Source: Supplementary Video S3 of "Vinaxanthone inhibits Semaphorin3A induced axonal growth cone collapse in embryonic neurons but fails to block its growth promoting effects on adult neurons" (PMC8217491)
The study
The authors culture isolated mouse sensory neurons, embryonic and adult, and test how Vinaxanthone, a small molecule described as a Sema3A inhibitor, affects their responses to the guidance protein Sema3A.

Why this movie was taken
It is the combined-treatment condition of a growth cone assay; companion movies show Vinaxanthone alone and Sema3A alone. Dorsal root ganglion neurons from E15 wild-type C57BL/6 mice were plated on laminin/poly-D-lysine glass and grown for about 24 h with NGF (50 ng/mL) so that they had neurites with growth cones. They were then given 0.1 µg/mL Vinaxanthone for 1 h, 100 ng/mL Sema3A was added, and filming began. Single panel, greyscale transmitted light, with no fluorescent marker. The methods give one image every 20 min for 6 h; the file has 16 frames and no printed clock, so its exact span is unsure. The fixed blue arrow marks the starting point for following a neurite. Scale bar 100 µm.

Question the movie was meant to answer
What do the neurites and their growth cones do over time after Sema3A is added to neurons pre-incubated with Vinaxanthone?

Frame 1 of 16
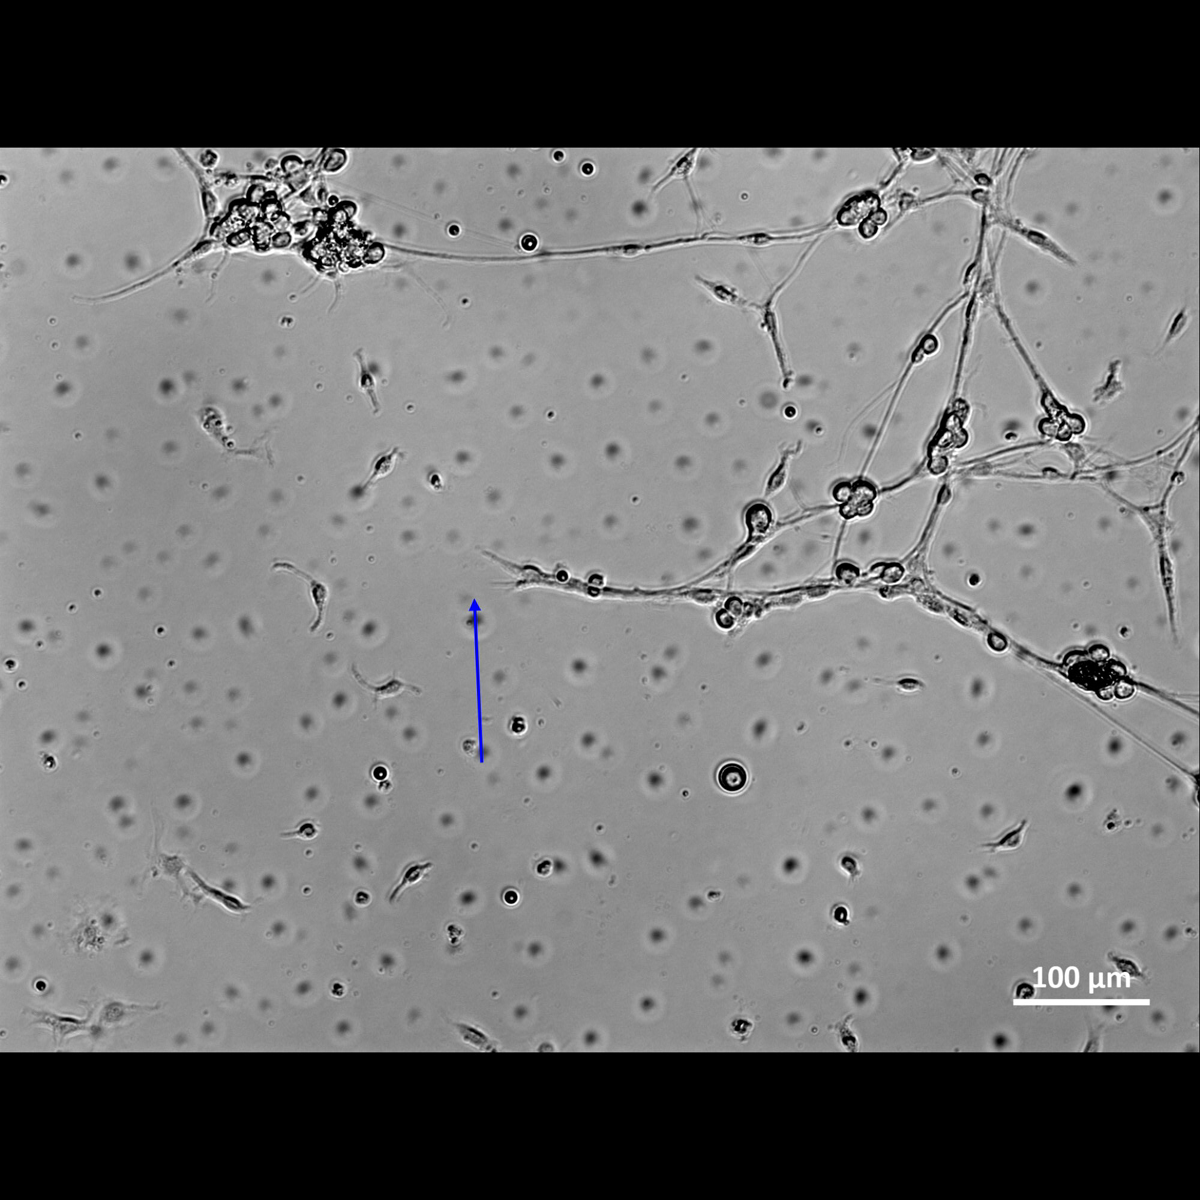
These are embryonic sensory neurons rebuilding a network in culture. Their round cell bodies sit singly or in clumps, joined by neurites that have bundled into long cables. Slender spindle-shaped cells lie along the cables and alone on the glass; they are probably Schwann cell precursors or fibroblasts, though nothing here labels them.

NGF, acting through TrkA, sustains these neurons, and laminin gives their integrins a grip. At each neurite tip, the growth cone pushes out actin-rich filopodia and lamellipodia, and microtubules follow to consolidate the advance. In other work, Sema3A binds neuropilin-1 with plexin-A co-receptors on such neurons, dismantling that actin and loosening adhesion, so growth cones collapse and neurites may retract. Collapse is not all-or-none: in E15 mouse sensory neurons, one hour at this Sema3A dose collapsed about 60% of growth cones, against about a third untreated (PMC4102519). Vinaxanthone is meant to block this signal. If it does, tips should stay spread and keep advancing; if not, more should shrink to blunt ends and stall or withdraw.

Sema3A has just been added, and the neurites are still extended. The bundle marked by the arrow ends in a splayed tip with several fine processes reaching into cell-free substrate. What looks like a spindle-shaped cell already lies in the bundle, about 35 µm behind the foremost process, so the tip may not be purely neuronal. Thin processes also radiate from the large upper-left clump. No collapse is evident yet, but one frame cannot show whether these tips are advancing.

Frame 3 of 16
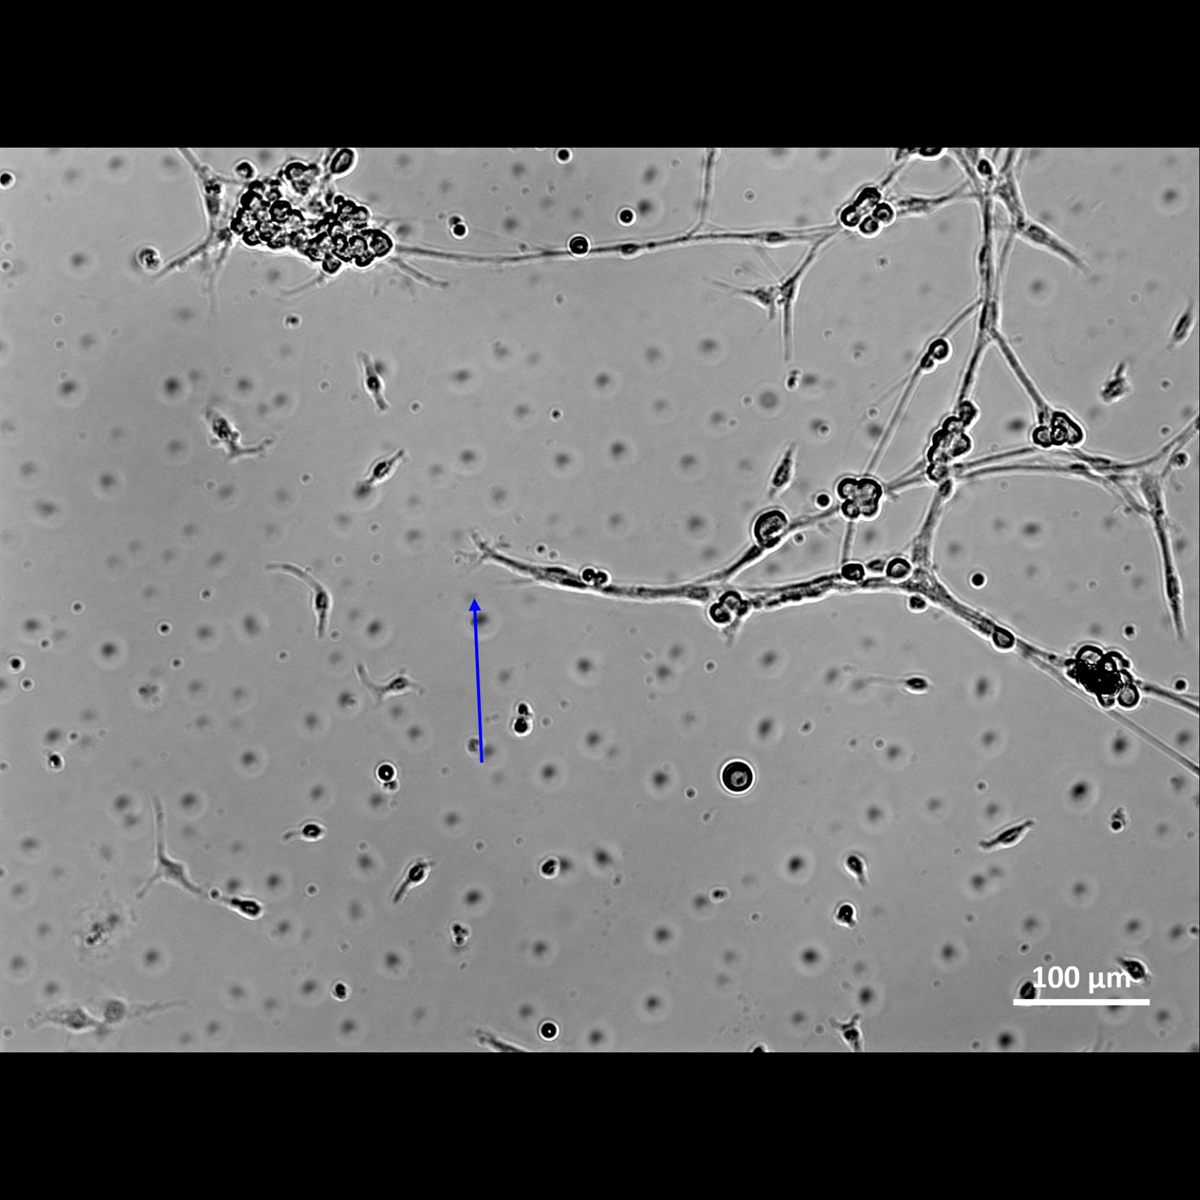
The arrow-marked bundle is still growing after Sema3A, with no sign of collapse at its tip. That tip has moved roughly 20-25 µm further into open substrate, and the thick shaft now fills ground that held only thin processes. The spindle-shaped cell in the bundle does not move forward with it, so the front is extending ahead of that cell, probably as microtubules and trailing axons move in behind an actin-rich edge; the cell's own leading process could still contribute. The tip still forks into fine branches, whereas collapse would leave it blunt. This fits Vinaxanthone blocking Sema3A, though slow or weak Sema3A signalling in these neurons would look similar this early.

The response is not uniform. The longest process from the upper-left clump shortens steadily, by about 60 µm, leaving a faint trail on the glass. It may be a neurite escaping the block, or the tail of a migrating spindle cell, since one lies at its base.

Elsewhere, fine strands between neighbouring cables disappear as the cables tidy into cleaner strands, and the clump's two lobes draw together. Neurite tension and cell-cell adhesion probably drive this, so it need not be a Sema3A effect.

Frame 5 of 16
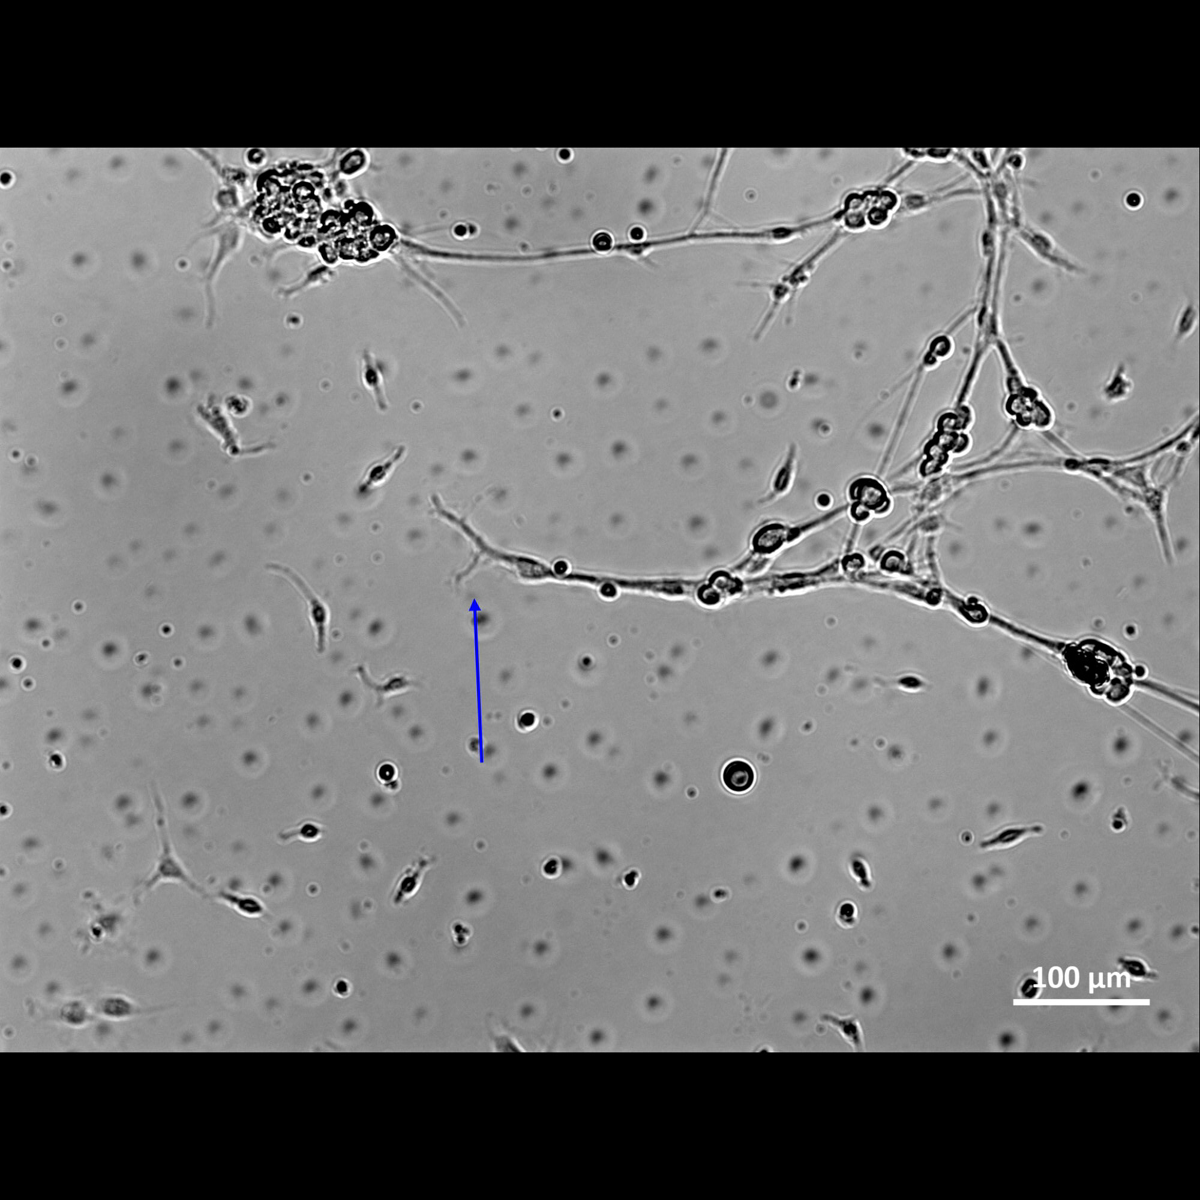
The leading front is speeding up, if anything, so Sema3A has still not collapsed its tip. It moves steadily about 40 µm further into bare substrate and opens into one long and one shorter arm with fine side processes. The spindle-shaped cell in the bundle also shifts forward, by about 20 µm, and lies about 35 µm behind the fork. It is probably a Schwann cell precursor following the axons, though without a label some of the forked front could be its own process. Continued advance fits a Vinaxanthone block, but this movie alone cannot show that the dose was active.

At the upper-left clump, the process that was shortening is nearly gone, while a spindle-shaped cell stretches out from the same base. That makes its withdrawal look more like a non-neuronal cell reorganising than growth cone collapse. On the side of the clump facing the cable, another process lengthens by about 35 µm; nothing yet shows whether it is a neurite.

At the right-hand junction, a long process shortens by about 50 µm, mostly early, as the cell body within it moves toward the junction. This looks more like glial migration than growth cone collapse. Nearby, a cluster of neurons is drawn along its cable, while a connecting cable frays into thin strands, probably under shifting tension, so the network is not simply tidying.

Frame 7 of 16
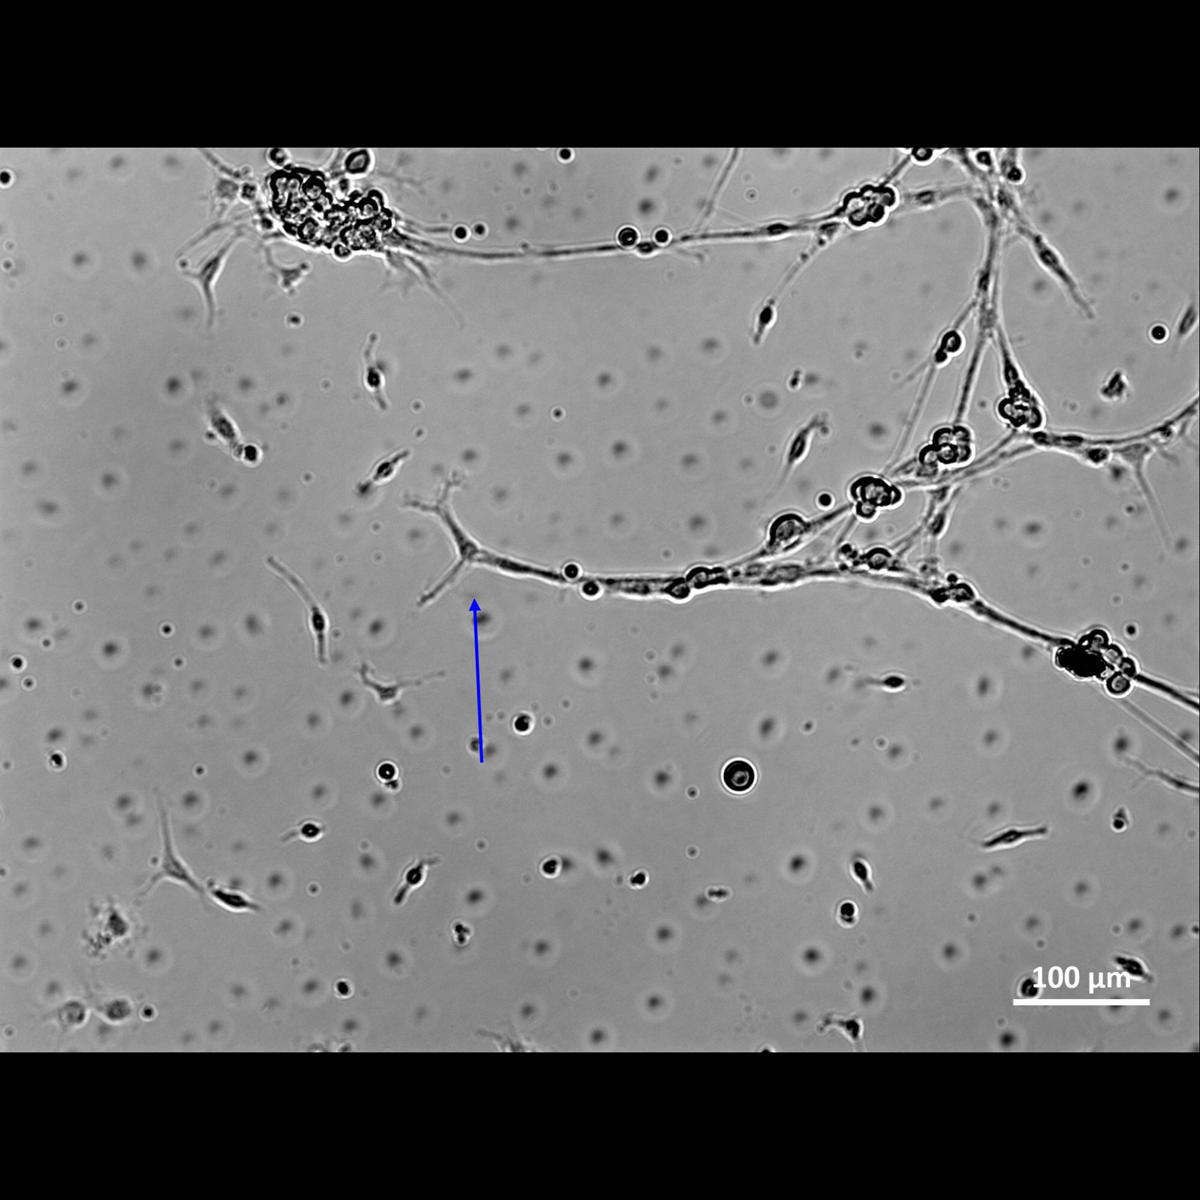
The leading front keeps advancing and stays spread about two hours after Sema3A by the nominal timing, later than the one-hour point at which Sema3A alone collapses most, though not all, such growth cones (PMC4102519). In the Sema3A-alone companion, many fine tip processes have thinned or gone by a similar frame and the shafts have roughened, although its timing is uncertain too. Here the lower arm lengthens by about 30 µm and the upper arm by about 20 µm, ending in a small fan of fine processes. However, the spindle-shaped cell behind the fork has moved about 50 µm into the branch point, so the forked tip now looks much like a migrating cell with processes of its own. Glia and axons may be advancing together, which makes this tip weaker evidence for Vinaxanthone.

The upper-left clump is now releasing cells: one spindle cell has pulled its body clear of the outer edge, still tethered by a thin strand, and a second separates from the near side. The clump also sprouts more short, fine processes toward the cable, but its long process there hardly gains length. Another spindle cell crawls about 20 µm outward from the upper cable, trailing a thin strand.

Neuronal clusters round up, and the right-hand junction shifts as its cables straighten, probably through tension and adhesion.

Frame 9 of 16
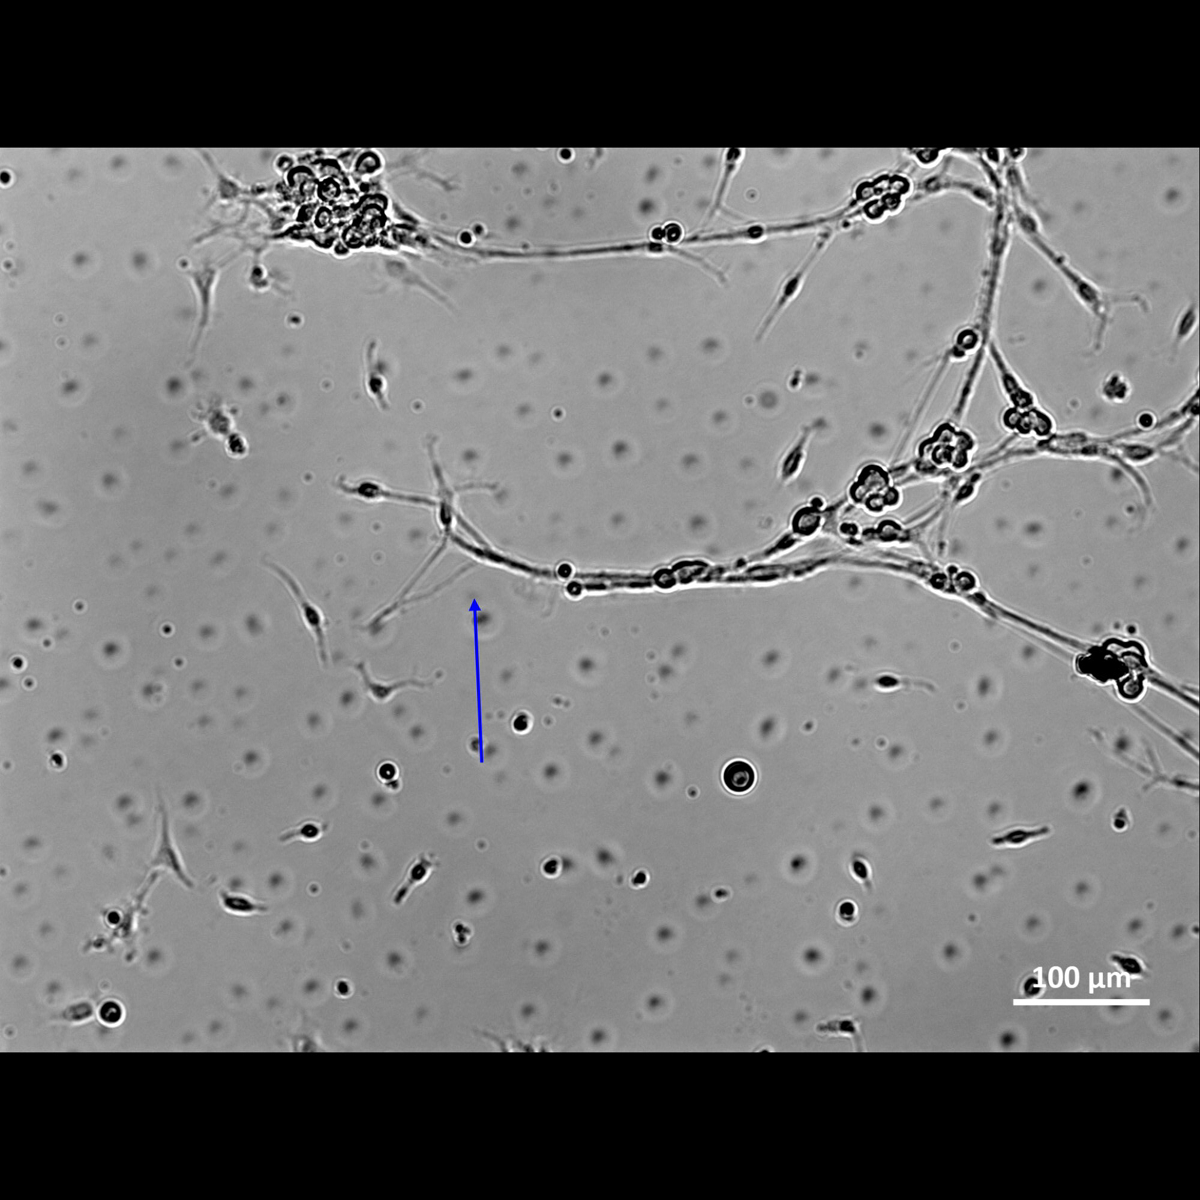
The leading front keeps extending and branching at about 2 h 40 min by the nominal timing, with no sign of Sema3A collapse. Its lower arm gains about 45 µm and separates into two strands. One joins the shaft behind the spindle-shaped cell, so it may be an axon branch rather than a process of that cell, which restores some of the evidence for neurite growth. The cell itself moves about 30 µm up the other arm, whose fine processes may still be its own.

That upper arm reaches a solitary spindle cell, which then lines up with it along a straight strand. Contact adhesion probably joined them, so not all of the new span is neurite growth.

Glia also explain more of the outgrowth elsewhere. The long process on the cable side of the upper-left clump now has a cell body at its base, so it is probably a migrating cell and not a neurite. A thin side process on the upper cable lengthens by about 20-25 µm, but it starts beside a spindle-shaped cell. Beyond the top junction, a spindle cell moves outward behind a newly forked tip, whereas the one that had crawled from the upper cable turns back, suggesting undirected glial movement. Neuronal clusters continue to compact.

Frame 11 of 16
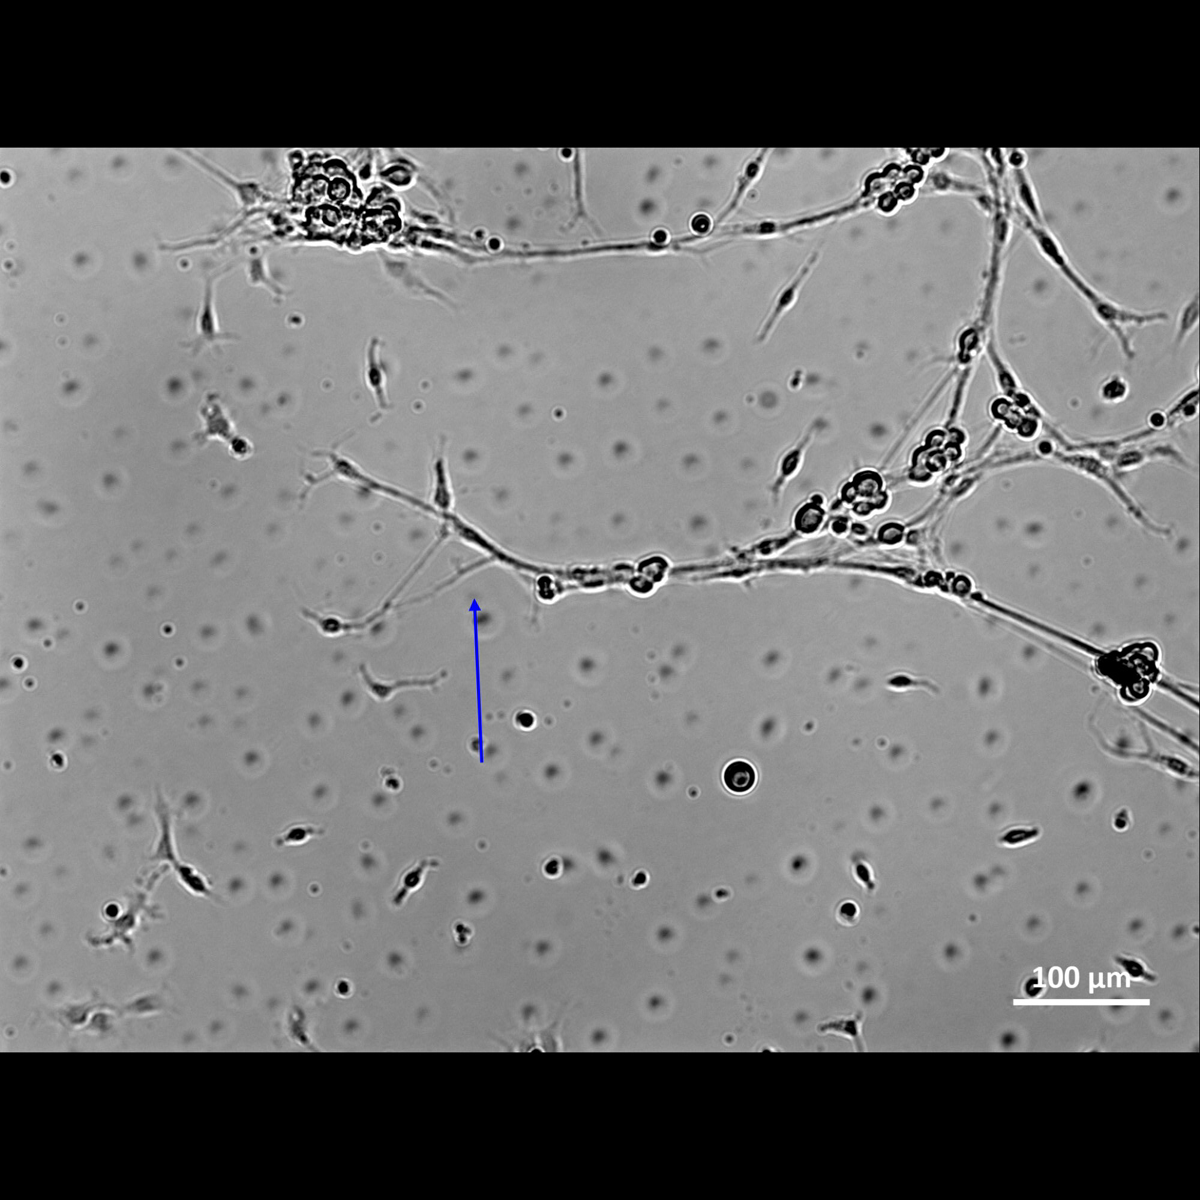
The leading arms and the loose spindle cells are joining into longer cables, and the front is still not collapsing about 3 h 20 min after Sema3A by the nominal timing. The lower arm closes a gap of about 35 µm and meets a second solitary spindle cell, which then gives up its own elongated axis and lines up with the strand. The strand to the first cell thickens, probably as axons bundle along it, and that cell spreads a forked tip about 25 µm further out.

The short upper arm now looks glial: its spindle cell leaves the branch point and moves up it, while its side process withdraws.

The upper-left clump extends a much longer outward process, and at the right-hand junction a process lengthens by about 20-25 µm. By contrast, the side process that had lengthened on the upper cable holds at first, then almost disappears. Because it arises beside a spindle-shaped cell, it may be a glial process being withdrawn; ordinary pruning or a local Sema3A response remain possible if it is a neurite.

